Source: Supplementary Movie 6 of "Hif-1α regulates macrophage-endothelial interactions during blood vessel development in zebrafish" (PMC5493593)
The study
The authors made zebrafish lacking both hif-1α genes (hif-1aa;hif-1ab double mutants) and filmed living embryos to test what this transcription factor does in blood vessel development and repair, and in the behaviour of macrophages near vessels.

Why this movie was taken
It follows the dorsal longitudinal anastomotic vessel (DLAV), which runs lengthwise along the dorsal trunk, in a hif-1α mutant; intersegmental vessels connect to it. Tg(kdrl:EGFP) marks endothelial cells (green) and Tg(mpeg:mCherry) marks macrophages (red). No hypoxia or drug treatment is mentioned. Single panel, lateral view, maximal intensity projections of confocal stacks, starting at 30 h post fertilization. The methods give one stack every 30 min for up to about 16 h; the interval and end time of this file are not stated. No clock or scale bar is visible in the first and last frames.

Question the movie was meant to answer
In a hif-1α mutant, does the DLAV change over time, do its endothelial cells form sprouts or new connections, and are macrophages seen near it?

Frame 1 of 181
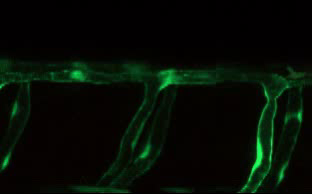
The trunk endothelium has already built a connected vessel circuit in this mutant. Intersegmental vessels, known to sprout from the axial vessels and climb between the somites, join the DLAV dorsally. In zebrafish generally, tip cells reach the roof of the neural tube and fuse with neighbours on the same side, so the DLAV starts as a left and a right tube that later link into a plexus [PMC8977097]. VEGF signalling drives the sprouting, and macrophages can assist fusion or repair. Hif-1α normally accumulates when oxygen is low and switches on genes including VEGF. With both copies of the gene lost, the movie asks whether DLAV endothelium still sprouts and reconnects, and whether macrophages come near it.

The kdrl:EGFP endothelium outlines intersegmental vessels as two thin walls around a dark core, so they appear to have lumens, and one widens into a funnel where it meets the DLAV. Bright swellings in the walls are probably endothelial cell bodies around their nuclei. The close pairs are probably left and right vessels projected together, and a dimmer band along the DLAV is probably the tube of the other side, so links between the two sides would be hard to see from here. The DLAV looks continuous, with no clear long sprout above it, although a short projection lies over the junctions of the brightest vessel and its neighbour. No definite mpeg:mCherry macrophage is visible, and flow cannot be judged from one frame.

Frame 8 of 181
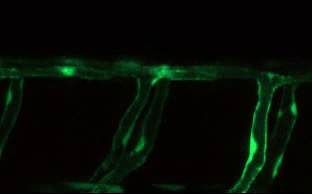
The endothelium is reshaping tubes that are already connected, with no sign of a new sprout. Where the brightest intersegmental vessel enters the DLAV, its pinched neck has opened, so the two walls now run more nearly parallel into the junction. Endothelial cells probably shifted along their junctions or spread there, perhaps helped by blood pressure, although a brief change in calibre is also possible. The cell body lower in that vessel has become shorter and bulges further into the lumen. In the neighbouring vessel, kdrl:EGFP that crossed the tube has thinned to a spot on each wall, which could be a cytoplasmic ring or bridge retracting, or a cell rotating in the projection.

The short projection above the DLAV is gone. Its slightly mixed signal in the first frame leaves open whether it was an endothelial process or a weakly labelled macrophage. No definite mpeg:mCherry macrophage is visible, and the DLAV remains continuous. The change arrives in a single step, so its course is unresolved.

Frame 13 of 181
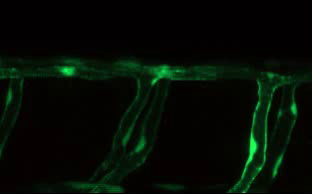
The endothelium shows no visible change over this interval. Each kdrl:EGFP cell body, including the one bulging into the lumen of the brightest intersegmental vessel, keeps its position and outline. The opened junction with the DLAV and the paired wall spots in the neighbouring vessel also persist. No sprout or new connection appears, and no definite mpeg:mCherry macrophage is present.

Such exact stillness in living endothelium probably means that one confocal stack is being held over several movie frames, so it cannot be read as endothelial quiescence or as proof that the reshaped junction is stable. If so, the earlier single-step change may span a full interval between stacks, perhaps about 30 min by the methods. That would be long enough for endothelial cells to slide along their junctions or retract a process, but also long enough for a macrophage to come and go unseen.

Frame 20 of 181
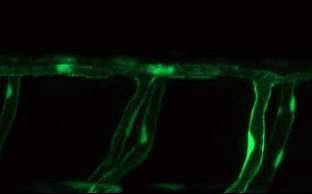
The trunk endothelium is rearranging cells within an intact network, not building new vessels. In the rear vessel of the middle intersegmental pair, a cell body moves dorsally toward the DLAV in two steps and narrows. Both cell bodies in the vessel beside the brightest one also rise, more than the slight drift of the trunk explains. This is probably endothelial migration along the wall, though rotation or tissue growth could contribute, and flow direction is unknown.

At the middle junction, the bright DLAV cell first withdraws its process from the intersegmental mouth, then lengthens along the DLAV, consistent with incorporation into that wall. The brightest vessel's mouth now flares into a funnel and its small inward spur is gone, so the nearly parallel walls noted earlier were transient.

Two distinct steps separated by stillness support the held-stack interpretation. The kdrl:EGFP endothelium shows no clear sprout or new connection, and no definite mpeg:mCherry macrophage accompanies this remodelling.

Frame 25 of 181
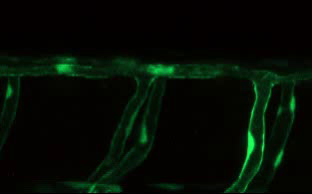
The endothelium does not visibly change over this interval. Every kdrl:EGFP cell body that had just moved, including the one in the rear vessel of the middle pair and the two in the vessel beside the brightest one, holds its place. The lengthened DLAV cell and the flared mouth of the brightest vessel also keep their outlines. No sprout leaves the DLAV, no new connection forms, and no definite mpeg:mCherry macrophage appears.

Because cells that had shifted between recent steps now all stop together, this is probably another held stack rather than a coordinated pause in migration. The interval therefore adds no evidence on whether the migrating cells have settled, whether the funnel is stable, or whether losing Hif-1α slows remodelling. The next step will show whether those cell bodies keep moving toward the DLAV.

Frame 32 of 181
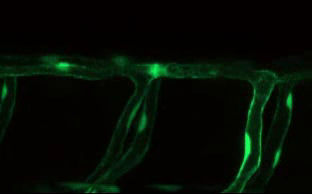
The endothelium is still moving cells within its existing tubes, with no sprout or new connection. In the rear vessel of the middle pair, the cell body keeps moving dorsally over two more steps, stretching along the wall and then shortening. This continued advance supports migration over rotation alone. In the brightest vessel, the bulging cell body flattens against the wall, leaving a clearer lumen, while the mouth deepens into a funnel. Cell spreading, perhaps under blood pressure, could explain both. Next to it, the neighbouring vessel loses one of its wall spots, consistent with a process thinning or retracting.

The bright DLAV cell at the middle junction shortens and again reaches toward the intersegmental mouth, so its earlier lengthening was reversible shape change, not clear incorporation.

A faint, slightly mixed signal appears beside the DLAV at the edge of view, then disappears by the last step. It could be a passing mpeg:mCherry macrophage, but it is too weak to identify.

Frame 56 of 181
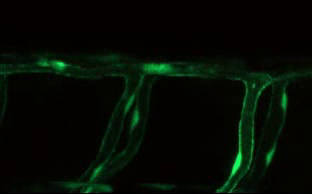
The endothelium is moving cells in opposite directions in different vessels, without sprouting. In the brightest intersegmental vessel, the cell body slides ventrally along the wall over successive steps, away from the DLAV, while those in the neighbouring vessel stay near their levels, so trunk drift cannot explain it. In the middle pair, both cell bodies continue dorsally and another appears near the ventral end. In other zebrafish work, cells of venous intersegmental vessels climb toward the DLAV against the flow, while arterial ones show no net migration [PMC6294260]. The middle pair fits the venous pattern, but the ventral run fits neither simply, and flow is not visible here.

The brightest vessel's funnel narrows and its bend straightens, leaving a more even tube. A small kdrl:EGFP spot persists in its mouth, possibly a wall fold or a cell process crossing it.

The bright DLAV cell rounds up, withdraws from the intersegmental mouth, then lengthens again along the DLAV. Another DLAV cell stretches beside a second bright spot, perhaps an overlapping cell; division is not established. No new connection or definite mpeg:mCherry macrophage appears.

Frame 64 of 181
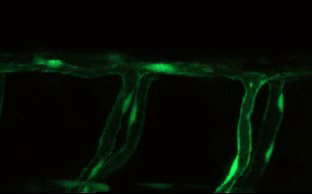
The endothelium is again remodelling calibre within open tubes. In a single step, the brightest intersegmental vessel narrows below its DLAV mouth, and its wall facing the neighbouring vessel gains a notch, with a wider lumen beneath. The even tube seen before was therefore temporary. Cell borders shifting or a local change in cell shape or tension could produce this; the lumen stays open, so pruning is not shown. The cell body in that vessel continues ventrally and stretches along the wall, while the lower cell next door rises and narrows, strengthening the case for independent migration.

In the DLAV, the bright cell at the middle junction tapers and shifts toward the brightest vessel, while the other bright cell moves the opposite way, so endothelial cells also redistribute along this vessel.

The spot in the mouth persists, favouring a stable fold or process. No sprout or new connection forms. A very faint patch above the DLAV near the brightest vessel cannot be identified as an mpeg:mCherry macrophage.

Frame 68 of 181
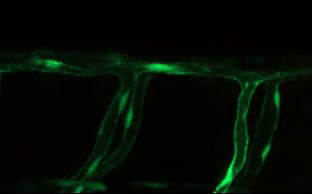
The endothelium keeps redistributing cells within open tubes, again in one step after held frames. The whole intersegmental set shifts slightly along the trunk, so only movement beyond that drift counts. In the brightest vessel, the cell body slides further ventrally, continuing its long run away from the DLAV. Next door, the upper cell rises a little while the lower one holds its level and shortens. In the middle pair, one upper cell body drops slightly, so its earlier dorsal advance is not strictly one-way; cells may pause or reverse as their junctions rearrange.

The notch in the brightest vessel persists and becomes more angular, with lumen still visible on both sides. This favours a local cell border or fold over a passing pulse of pressure, and there is still no pruning. At its mouth, the thickened wall facing the neighbour thins to a spot, probably as cytoplasm redistributes.

The DLAV cells largely keep their places. No sprout, new connection or definite mpeg:mCherry macrophage appears.

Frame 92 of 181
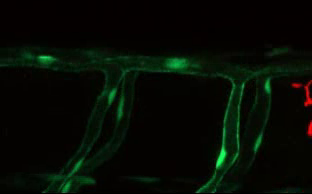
The endothelium briefly narrows the brightest intersegmental vessel, then reopens it as a wider, smoother tube. First its cell body reverses its ventral run and the strong kdrl:EGFP signal draws up into a U across the lower lumen. One cell probably retracted its ventral end, with only dimmer wall below. The next step restores the lower walls, and the tube then widens. Cell shortening and re-spreading, or a temporary drop in pressure, could explain this; pruning did not follow. The notch and mouth spot fade, so my earlier idea of a stable fold there is weakened.

Beyond trunk drift, the bright DLAV cell migrates from the middle junction toward this vessel, rounding up, while the upper cell next door climbs toward the DLAV. In the middle pair, the lower of the two upper cell bodies climbs level with its partner, then drops back, so dorsal movement is again reversible. A faint elongated signal above the DLAV is unidentified; no sprout or connection is clear.

The first definite mpeg:mCherry macrophages now appear, initially ventrally, then as branched and compact profiles beside the neighbouring vessel. Macrophages therefore reach this region without Hif-1α, but arrive after the tube reopened, and contact is not visible.

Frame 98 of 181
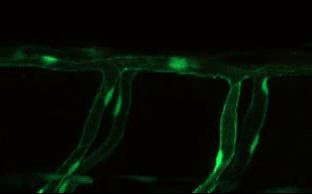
The macrophages leave while the endothelium keeps reshaping open tubes. Both mpeg:mCherry profiles beside the neighbouring vessel are gone after one step. Trunk drift would have carried them further into view, so they probably crawled away, or moved out of the imaged depth. Their visit looks like brief patrolling, with no vessel contact or new connection left behind. The elongated signal above the DLAV also disappears from its place, which argues against a stable sprout.

In the brightest vessel, the mouth narrows and kdrl:EGFP now crosses it, while the lumen beneath bows gently outward. Cell borders shifting or a thin process spanning the entrance could explain this; the tube stays open. Its cell body thins and extends ventrally, so the earlier shortening was reversible.

The two bright DLAV cells move slightly toward this vessel, against the drift of the intersegmental vessels, supporting independent migration along the DLAV. Most intersegmental cell bodies simply follow the drift.

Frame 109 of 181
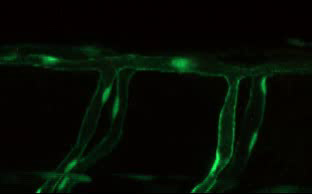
The endothelium reopens the entrance of the brightest intersegmental vessel, again in one step between held frames. The kdrl:EGFP that crossed its mouth is gone, so that bridge was transient, probably a process or overlapping cell edge that withdrew. Just below, the tube stays narrow and its wall facing the middle pair gains a shoulder above a wider lumen. Cell borders shifting or uneven tension could explain this, and nothing suggests pruning. Its cell body thins and stretches further ventrally, continuing that run.

Intersegmental vessels drift slightly along the trunk, while both bright DLAV cells again move slightly the other way, supporting independent migration. In the middle pair, one upper cell rises a little as the other drops. A further kdrl:EGFP-positive profile enters along the DLAV at the edge of view, probably another wall cell.

A faint elongated signal above the DLAV also enters, unconnected and unidentified. No sprout or new connection forms, and no definite mpeg:mCherry macrophage returns, so this remodelling proceeds without one visible nearby.

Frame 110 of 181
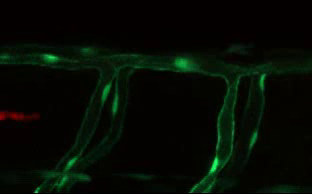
A macrophage enters the somite beyond the middle intersegmental pair, showing that immune surveillance here continues without Hif-1α. Its mpeg:mCherry-positive body, absent one frame earlier, lies stretched along the body axis, well ventral to the DLAV and separated from the nearest vessel by a clear gap. The thin shape probably reflects crawling between muscle fibres or along a tissue boundary. Since it appears in one step at the edge of view, its path and direction are unresolved. The vessel nearest it shows no sprout or break that would explain recruitment.

The endothelium again reshapes the brightest intersegmental vessel: its lumen bulges below a still-narrow neck, while its cell body shortens and thickens low in the wall. Uneven wall tension or pressure could explain this; the tube stays open, and the macrophage is too far away for contact to be the cause.

The faint signal above the DLAV now lies near this vessel's junction. If it is the same object, it moved much farther than the vessels did, which favours a motile cell, perhaps a pigment cell, over a sprout.

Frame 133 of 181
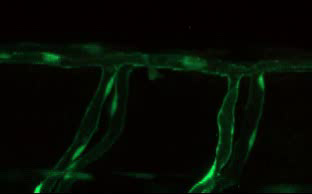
A macrophage makes its closest approach to a vessel so far, then leaves without a new connection. In one step an mpeg:mCherry cell appears across the lower part of the middle intersegmental pair, its branched end overlapping one vessel and its long process trailing away between segments. It is probably the cell last seen beyond this pair, although a second cell is possible, and projection cannot prove contact. It is gone a step later, fitting patrol rather than repair.

The endothelium keeps remodelling. The lowest distinct cell body in the middle pair climbs dorsally, while that of the brightest vessel stretches further ventrally. This vessel's walls become scalloped, perhaps from uneven tension. The bright DLAV cell spreads, dims and shifts toward this vessel.

The faint object above the DLAV moves off in one step, so it is probably a motile cell, but nothing here identifies it. Xanthophore autofluorescence, reported only after 40 h [PMC10997200], would be just about due. A dim triangular profile then appears beneath the DLAV, with a faint line crossing the vessel above it. Its sudden appearance and weak, mixed signal suggest another motile cell, but a short endothelial sprout remains possible.

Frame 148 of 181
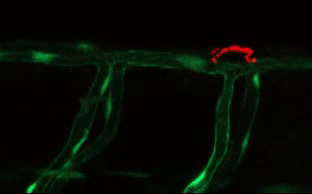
A macrophage now comes to the DLAV itself, so loss of Hif-1α does not prevent macrophages from reaching this vessel. The branched mpeg:mCherry cell first appears dorsal to the DLAV, beyond the vessel beside the brightest one. If it is the same cell, its next step carries it to the junctions of that pair, where it arches with both ends at the DLAV's dorsal edge. It may be probing the wall or crawling along it, though projection cannot prove contact. The DLAV is continuous beneath it, with no visible break or sprout to explain the visit.

The brightest vessel had already lost its scalloping before the macrophage arrived, and its tube now becomes more even, probably as wall tension or cell spreading evens out. The lowest distinct cell in the middle pair keeps climbing and elongates.

The dim profile beneath the DLAV vanishes, a similar one shows above the vessel, then one beneath again, and finally one across the middle pair. This mobility makes the short sprout I left open unlikely and favours a wandering cell, perhaps a pigment cell.

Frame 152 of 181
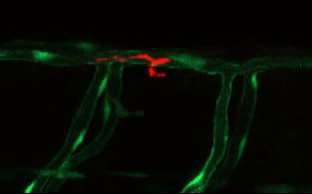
The macrophage crawls along the DLAV instead of staying at the junctions it reached earlier. If it is the same cell, one step carries it most of the way to the middle intersegmental pair, far beyond the slight trunk drift. The mpeg:mCherry cell has changed from an arch into a long, thin body over the DLAV, with one end at the middle pair's junctions and a short branch hooking into the tissue below. This shape fits a cell using the vessel as a track while probing beside it, though projection cannot show whether it touches the wall.

The kdrl:EGFP endothelium it left behind shows no new sprout or connection. The DLAV's dorsal edge there looks faint and slightly indented, but a break is not clear. The brightest vessel stays open, with a slightly wider mouth. The lowest distinct cell body in the middle pair keeps climbing and shortens, well away from the macrophage, so its migration needs no macrophage nearby; most other cell bodies follow the drift.

The dim profile has moved to the other vessel of the middle pair, again favouring a wandering cell.

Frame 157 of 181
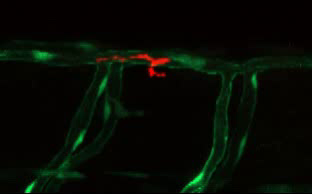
Neither the macrophage nor the endothelium visibly changes over this interval. The mpeg:mCherry cell keeps exactly the same stretched body along the DLAV, with its end at the middle pair's junctions and its hooked branch in the tissue below. The kdrl:EGFP cell bodies, the open tube of the brightest vessel and the dim profile across the middle pair also hold their places.

A crawling macrophage normally keeps extending and retracting processes, so this shared stillness is probably another held stack. It therefore does not show that the macrophage has settled on the DLAV or attached to its wall, and my idea that it uses the vessel as a track still rests on a single step. The slightly crisper vessel walls come from image compression, not new junctions. No sprout or new connection appears beside the macrophage.

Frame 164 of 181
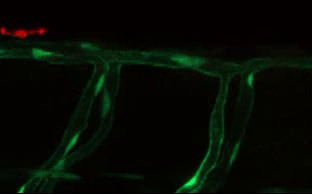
The macrophage patrols further along the DLAV and then leaves it, with no sign of repair. In one step, if it is the same cell, it passes the middle intersegmental pair and spreads several branches, one crossing a bright kdrl:EGFP cell body in the vessel wall. In the next it lies stretched dorsal to the DLAV, separated by a clear gap and heading out of view. The first move supports my track idea, but the departure argues against lasting attachment. Overlap in projection still cannot show contact.

The DLAV behind it stays continuous, with no new sprout or connection. The endothelial cell it overlapped later tapers toward the middle pair, perhaps extending along the wall; similar shape changes occurred without macrophages, so a causal link is not shown. The brightest vessel narrows again below its mouth but keeps a lumen. Next to it, the lower cell body of the neighbouring vessel slips ventrally and thins, and one upper cell of the middle pair broadens, so cells keep rearranging far from the macrophage.

The dim profile leaves the middle pair; a similar one appears briefly beneath the DLAV beyond it, again fitting a wandering cell.

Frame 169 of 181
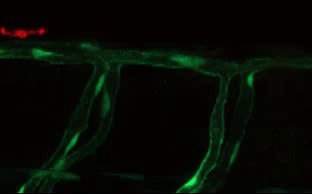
Neither the macrophage nor the endothelium visibly changes over this interval. The mpeg:mCherry cell stays stretched dorsal to the DLAV with the same gap beneath it, and its end processes neither extend nor retract. The kdrl:EGFP cell bodies also hold their places, including the tapered DLAV cell near the middle intersegmental pair, and the brightest vessel keeps both its narrow neck and its open lumen.

A migrating macrophage and a remodelling vessel wall would be unlikely to stop at the same moment, so this is probably another held stack, and the faint roughening of some walls is compression. The interval therefore cannot show whether the macrophage has paused or is still leaving. My earlier wording that it was heading out of view went too far, because its direction rests on one step. The DLAV remains continuous, with no new sprout or connection.

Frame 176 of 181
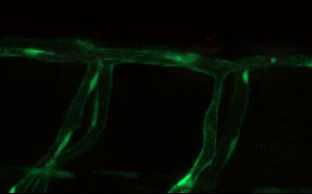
The macrophage completes its visit and leaves, with no new DLAV connection behind it. In one step its mpeg:mCherry body moves away along the dorsal tissue until only a tip remains, and the next step removes that too. It travels much farther than the trunk drifts, so active crawling is likely, and the direction I withdrew earlier is now supported. This fits patrol, although earlier brief contact cannot be excluded.

The endothelium keeps rearranging within its tubes. In the middle pair, one cell body flattens into a long spindle and extends ventrally while its neighbours hold their levels, suggesting spreading along the wall. In the vessel beside the brightest one, the lower cell body that had slipped ventrally moves back dorsally. The brightest vessel's neck dims until its two walls barely separate, with a clear lumen beneath, so the neck may be closing, but pruning is not shown.

A compact kdrl:EGFP spot appears in the DLAV beyond the neighbouring vessel, perhaps a rounded wall cell, a fragment or a labelled cell in the lumen. A faint signal above the DLAV is too weak to identify. No sprout forms.

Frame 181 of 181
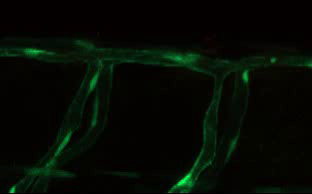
The endothelium does not visibly change over these last frames, and no mpeg:mCherry macrophage returns. Every kdrl:EGFP cell body keeps its place, including the long spindle in the middle pair. The brightest vessel keeps a lumen below its narrow neck, but whether the neck itself is open cannot be told. This is probably one more held stack, with only compression altering wall sharpness. The compact spot in the DLAV also stays put, but that cannot separate a wall cell from a fragment or a labelled cell lodged in the lumen.

Over the whole movie, the mutant DLAV stays continuous while its endothelial cells migrate, stretch and change tube calibre, without a clear sprout or new connection. In the study's control embryo, filmed from the same stage, the DLAV sends up long branching sprouts, and macrophages sit beside it almost throughout. Here macrophages come near and crawl along it, so Hif-1α is not essential for that, but their visits are late and brief. The missing sprouts therefore fit lost Hif-1α, acting through macrophages, endothelium or both; a few embryos cannot separate these or show how often each occurs.

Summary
The trunk endothelium starts as a connected circuit, with open intersegmental vessels joining the DLAV. Without Hif-1α it keeps this circuit while cells move within the walls. The movie starts at 30 h post fertilization and holds 30 separate stacks, mostly for six frames each. If stacks are 30 min apart, it ends near 44.5 h.

By frame 32, one cell body in the middle pair climbs toward the DLAV, and others follow. From about frame 38, the cell in the brightest vessel mainly moves ventrally, with a reversal at frame 74. That vessel's funnel-shaped mouth opens and closes repeatedly, then ends as a narrow neck whose walls barely separate, with a lumen beneath (frame 181). A bright DLAV cell leaves the middle junction and, by frame 98, lies partway to the brightest vessel.

mpeg:mCherry macrophages first appear at frame 86 (about 37 h) and make brief visits through frame 121. Between frames 140 and 176 (about 41.5–44.5 h), one, if it is the same cell, reaches the DLAV, crawls along it and leaves. This fits patrol better than repair.

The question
The mutant DLAV does change: its endothelial cells shift and stretch along a continuous vessel (frames 1, 32, 98, 181). I saw no clear kdrl:EGFP sprout or new connection. Macrophages are clearly seen near it: one reaches the junctions by frame 148, stretches over the DLAV at frame 152, branches across it before frame 164, then leaves by frame 176. Projection cannot prove contact.

The study's other movies from the same stage give this meaning. In a control embryo, macrophages sit beside the DLAV from the first frame, and sprouts rise above it about halfway through. In a wild-type dorsal view, sprouts bridge the left and right tubes next to macrophages. In a mutant dorsal view the two tubes make only short, passing protrusions and never join, with no macrophage in view, and the macrophage-ablated embryo also shows no sprouts above its DLAV. So the mutant forms its first DLAV but probably fails to build the plexus. These single embryos cannot give rates, show that the mutant's brief macrophage visits cause the failure, or exclude a direct endothelial need for Hif-1α. Links between sides would also be hard to see in this lateral view.

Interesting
1. Endothelial cells climb in the middle pair but mainly descend in the brightest vessel. Climbing against flow is known in venous intersegmental vessels, while arterial ones show no net migration [PMC6294260], so the descent is unexplained. I am confident of the movement and unsure of the cause. Imaging labelled red blood cells, then stopping flow, in mutants and siblings would test it.

2. The brightest vessel's upper wall loses more than half its kdrl:EGFP signal as its strong cell moves ventrally, and its neck narrows (frames 35, 98, 152, 181). The middle pair's outer wall loses only about a fifth, so general bleaching is not the whole cause. Weaker-expressing neighbours may be replacing that cell in the wall, or the neck may be heading toward pruning. Mosaic labelling, a junction marker and longer imaging with flow would test it.

3. Macrophages crawl along the mutant DLAV but do not stay, whereas in the control they remain beside it for hours. Hif-1α may be needed for macrophages to settle, or the mutant vessel may lack a signal that holds them. Confidence is low, because this rests on few embryos and inferred cell identity. Restoring Hif-1α only in macrophages or only in endothelium, and scoring dwell time and sprouts, would test it.

